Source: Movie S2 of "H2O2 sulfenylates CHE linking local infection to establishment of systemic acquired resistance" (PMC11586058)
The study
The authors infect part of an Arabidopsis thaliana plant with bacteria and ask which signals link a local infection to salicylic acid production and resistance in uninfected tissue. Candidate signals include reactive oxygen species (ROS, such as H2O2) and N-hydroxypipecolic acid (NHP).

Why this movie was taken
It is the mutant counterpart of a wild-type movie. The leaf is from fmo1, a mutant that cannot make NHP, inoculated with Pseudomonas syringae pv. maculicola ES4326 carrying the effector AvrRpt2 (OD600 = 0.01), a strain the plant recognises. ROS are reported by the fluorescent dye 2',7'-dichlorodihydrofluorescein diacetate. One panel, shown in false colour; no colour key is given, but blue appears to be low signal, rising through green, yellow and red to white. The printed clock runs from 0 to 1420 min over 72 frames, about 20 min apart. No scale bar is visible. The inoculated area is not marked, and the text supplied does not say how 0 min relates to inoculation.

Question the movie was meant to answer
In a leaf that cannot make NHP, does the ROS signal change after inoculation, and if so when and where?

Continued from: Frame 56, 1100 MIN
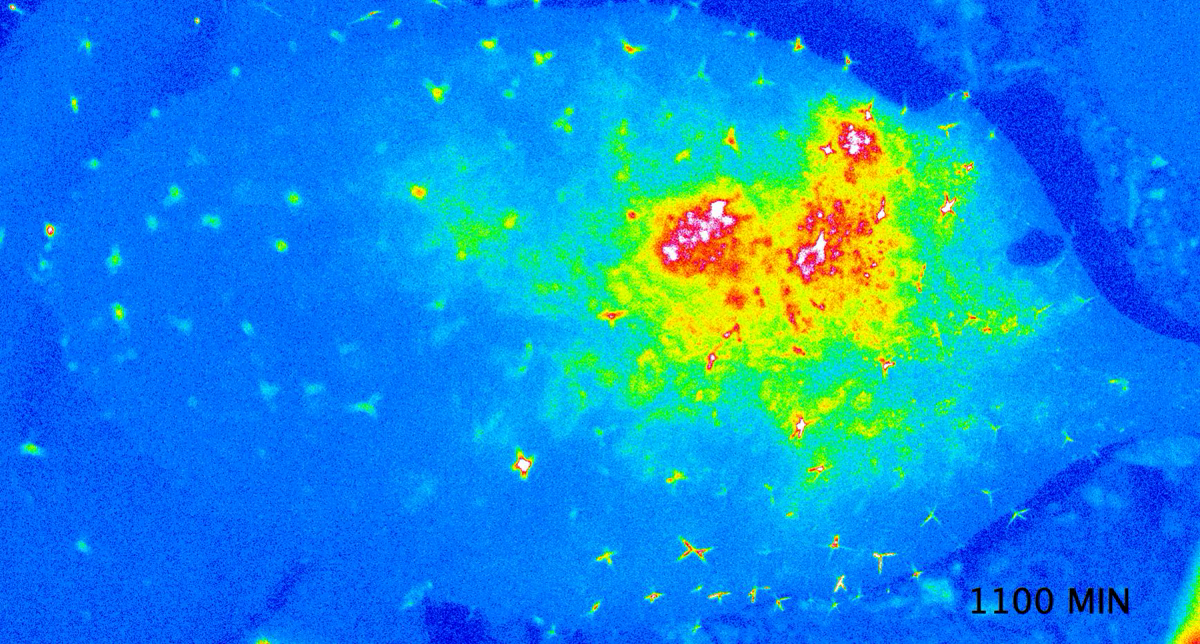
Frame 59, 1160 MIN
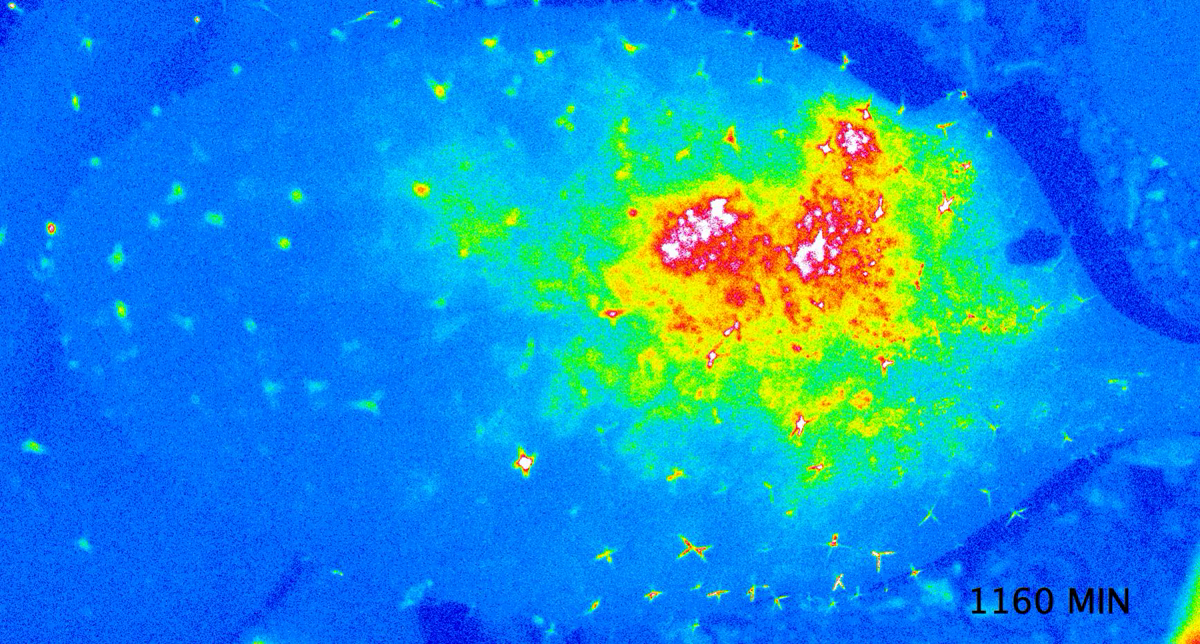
The fmo1 leaf is gaining oxidised dye steadily and its response now expands quickly at the edges, while cells between the strongest foci catch up. Cells bridging the tipward patch and central zone reach high signal, the marginal patch gains saturated points and new strong spots toward the central zone, and a rounded focus nearer the midrib strengthens in place. Weakly to moderately oxidised tissue spreads faster between 1100 and 1140 min than at any earlier time, yet each site rises gradually and the far tip and surroundings do not change. That pattern fits progressive recruitment of cells better than a coordinated burst. RPS2-driven oxidant production is probably recruiting these cells as bacterial load rises, although spreading ROS or leaked DCF could contribute.

Near the midrib, cells form blocky patches, some ring-like. These may be areoles, mesophyll compartments bounded by minor veins that limit bacterial or signal movement. Across the midrib, groups also brighten, while the far tip stays low: without NHP, strong oxidation remains regional.

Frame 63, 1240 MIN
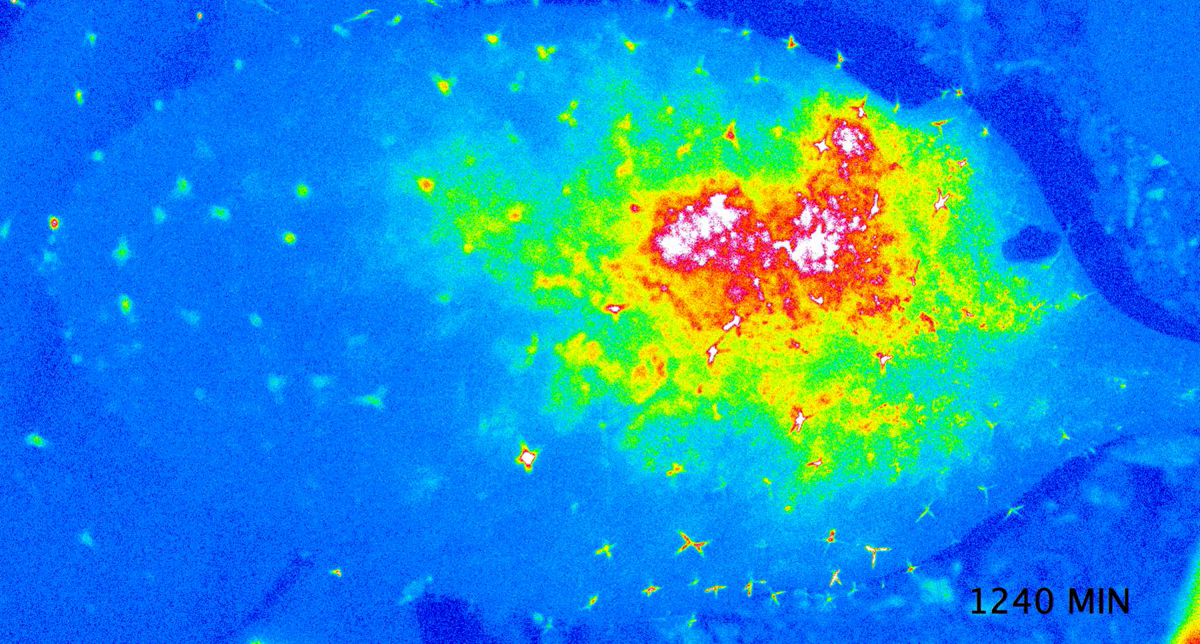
The fmo1 leaf is still accumulating oxidised dye, and its two largest cores are now linked by strongly oxidised cells. The rise is continuous from frame to frame: in the tipward and central cores, saturated spots join into areas about twice as large, and the first saturated points appear in the bridge between them at about 1180 to 1200 min, then multiply. The marginal core grows more slowly, its saturated area increasing by about a fifth while strongly oxidised tissue widens around it. Different rates at neighbouring sites suggest each group follows its own course: bridging cells are probably being recruited by RPS2 signalling, with ROS or leaked DCF from the flanking cores possibly helping, while new oxidation at the older marginal site only modestly exceeds dye loss.

Toward the midrib, cells in the ring-like patch strengthen in place, and small blocky groups tipward of the main zone rise to moderate signal. Their stable borders fit my areole idea, with minor veins limiting bacteria or signals, though veins remain unresolved. The far tip stays low, so late oxidation without NHP still reaches only adjoining tissue.

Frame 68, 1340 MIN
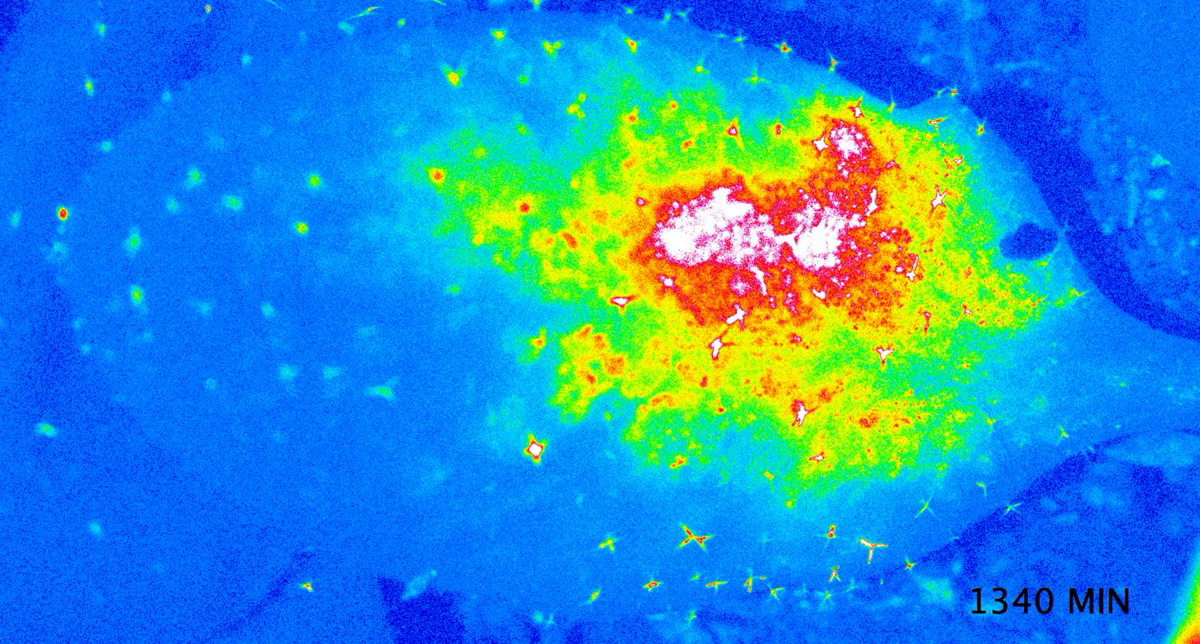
The fmo1 leaf is still adding oxidised dye, and cells in the bridge between the tipward and central cores now reach the top of the display range, leaving one nearly continuous strong core. Saturated points spread through the bridge at an increasing pace right up to 1340 min, although saturation hides further rises inside the core. The marginal core enlarges until about 1300 min and then levels off, so new oxidation there may now only balance dye loss.

Outward growth is strongest tipward of the core and across the probable midrib: cell groups rise to moderate signal, and small elongated foci emerge from about 1280 min. In the ring-like tissue near the midrib, the strongest focus fades while the adjoining tipward group gains new foci. As in the early central zone, neighbouring groups follow different courses: oxidant output, probably RPS2-driven, may be starting in some while ending in others, where dying cells could leak DCF, though no collapse is visible.

The far tip stays low, so this late expansion without NHP remains regional.

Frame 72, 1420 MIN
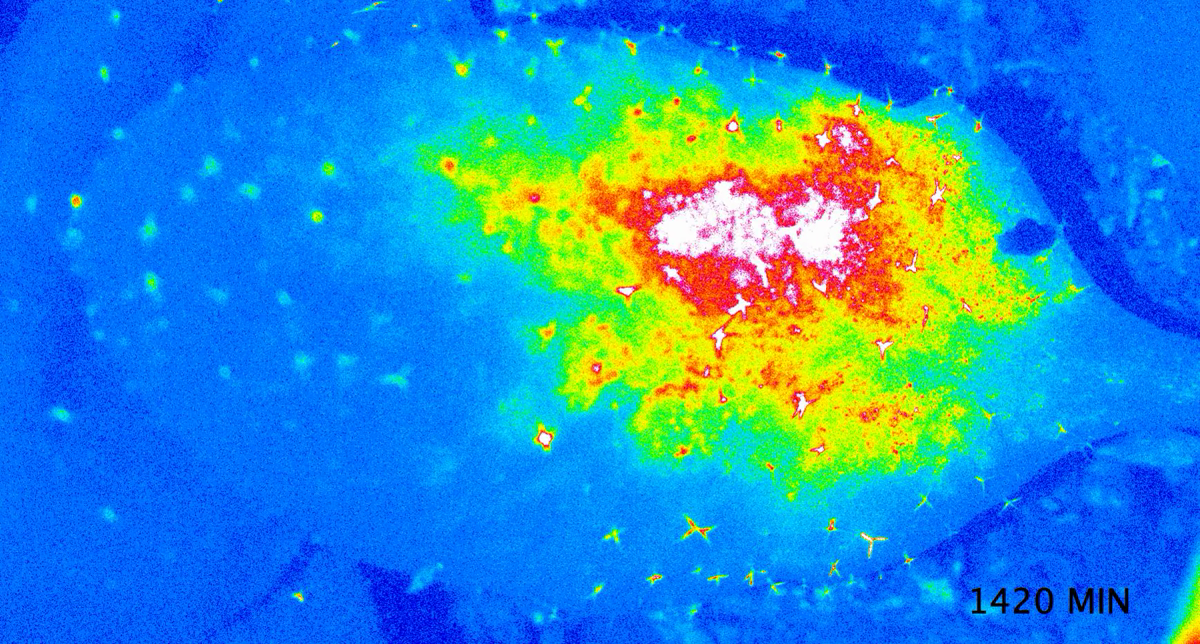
The fmo1 leaf ends the movie still recruiting cells at the tipward edge of its strong core, while expansion elsewhere slows. Foci just beyond the core brighten from 1360 min and join it as a strongly oxidised wedge by about 1400 min, while cells on its midrib side also gain signal. These cells bordered intense oxidation, so ROS or leaked DCF from neighbours may contribute alongside their own RPS2 response. The weakly oxidised outer edge of the whole region advances less with time and has nearly stopped in the last 20 min, perhaps because it is running out of bacteria-exposed tissue or approaching the limit of local signals.

The marginal core loses nearly half of its saturated area after 1360 min. Dye loss there may now exceed new oxidation, although the neighbouring margin moves inward, so tissue tilt could contribute. In the ring-like patch, one spot strengthens until about 1380 min while surrounding foci soften, again showing cell groups on separate courses. The tip shifts slightly toward the petiole, perhaps through leaf curling or water loss; collapse is still not evident.

Across the movie, ROS build-up without NHP begins early, intensifies for hours and expands regionally, while the far tip stays low.

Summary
In other work, AvrRpt2 cleavage of RIN4 activates RPS2 (PMC13378167), which drives calcium influx, oxidant production and often cell death. This fmo1 leaf lacks NHP, yet its cells oxidised dye locally and progressively. One marginal patch was already strong at 0 min, and a weak central zone brightened by 40 min. By 340 min a compact tipward patch had formed, one of its foci around a trichome base, while cells around the central trichome dimmed, then recovered by 520 min. From about 580 min, cells between the foci responded and the zones began merging, and from about 820 min the zone grew strongly toward the probable midrib. By 940 min, weaker groups had risen across the midrib, tipward and toward the petiole. The rise was smooth, fastest in area around 1100 to 1140 min; the two largest cores joined by 1340 min, and outward growth had nearly stopped by 1420 min, when elevated signal spanned much of the petiole half on both sides of the midrib. The far tip stayed at its starting level. RPS2 signalling in growing numbers of bacteria-exposed cells probably drove this, but neither bacteria nor RPS2 activity was imaged. The signal reflects accumulated dye oxidation minus loss, not H2O2 alone.

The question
Largely answered for this leaf. The ROS-reporting signal does change without NHP: it rises in the central zone by 40 min, forms distinct foci by 340 min, merges after about 580 min, and expands regionally from 940 to 1420 min. The unchanged tip and surroundings argue against a leaf-wide dye or brightness increase. The authors' wild-type leaf follows a similar course, weak for hours, rising from about 600 to 700 min and strong by 1160 min, so NHP is not needed for this late rise. Wild-type signal also enters the petiole by about 940 min and outlines veins in the opposite half after 1200 min. The petiole end of the fmo1 leaf stays near its starting level and no vein pattern appears, but these are single leaves with different display ranges and responding sites, so this is not yet evidence that NHP extends the signal. Time zero and the inoculated area are undefined, other leaves are not assessed, and no mock-treated leaf excludes wounding or late dye conversion.

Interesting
1. Neighbouring cell groups follow different courses: the central zone dims by 340 min and recovers while the tipward patch strengthens, and the marginal core shrinks at the end while a wedge is recruited elsewhere. Uneven effector delivery or repeated oxidant bursts could explain this. The divergence is clear, its cause uncertain. Imaging fluorescent bacteria with a reversible H2O2 sensor such as roGFP2-Orp1, plus a death stain, would test it.

2. Signal mostly spreads outward from the first foci, yet weak groups rise across the probable midrib while a strip along it, most clearly near the petiole, lags behind tissue on both sides; that strip is largely filled by 1420 min. Signals acting without NHP, or sparse bacteria, could seed these groups. Confidence is moderate for the pattern, low for long-distance spread. The authors' rbohD leaf brightens mainly in one compact patch and shows no comparable regional expansion before it folds, which makes RBOHD a candidate for the spread but not the only oxidant source; in pattern-triggered immunity, cytosolic oxidation is likewise largely RBOHD-independent (PMC10069903). Marking the infiltrated area, plating bacteria from each side, and testing fmo1 rbohD and rps2 plants at matched settings could separate these.

3. Near the midrib, blocky or ring-like groups around 1160 min resemble areoles, suggesting that minor veins constrain bacteria or signals. Confidence is low because minor veins are unresolved. Overlaying vein images, or a vascular marker, on the ROS map would test this.

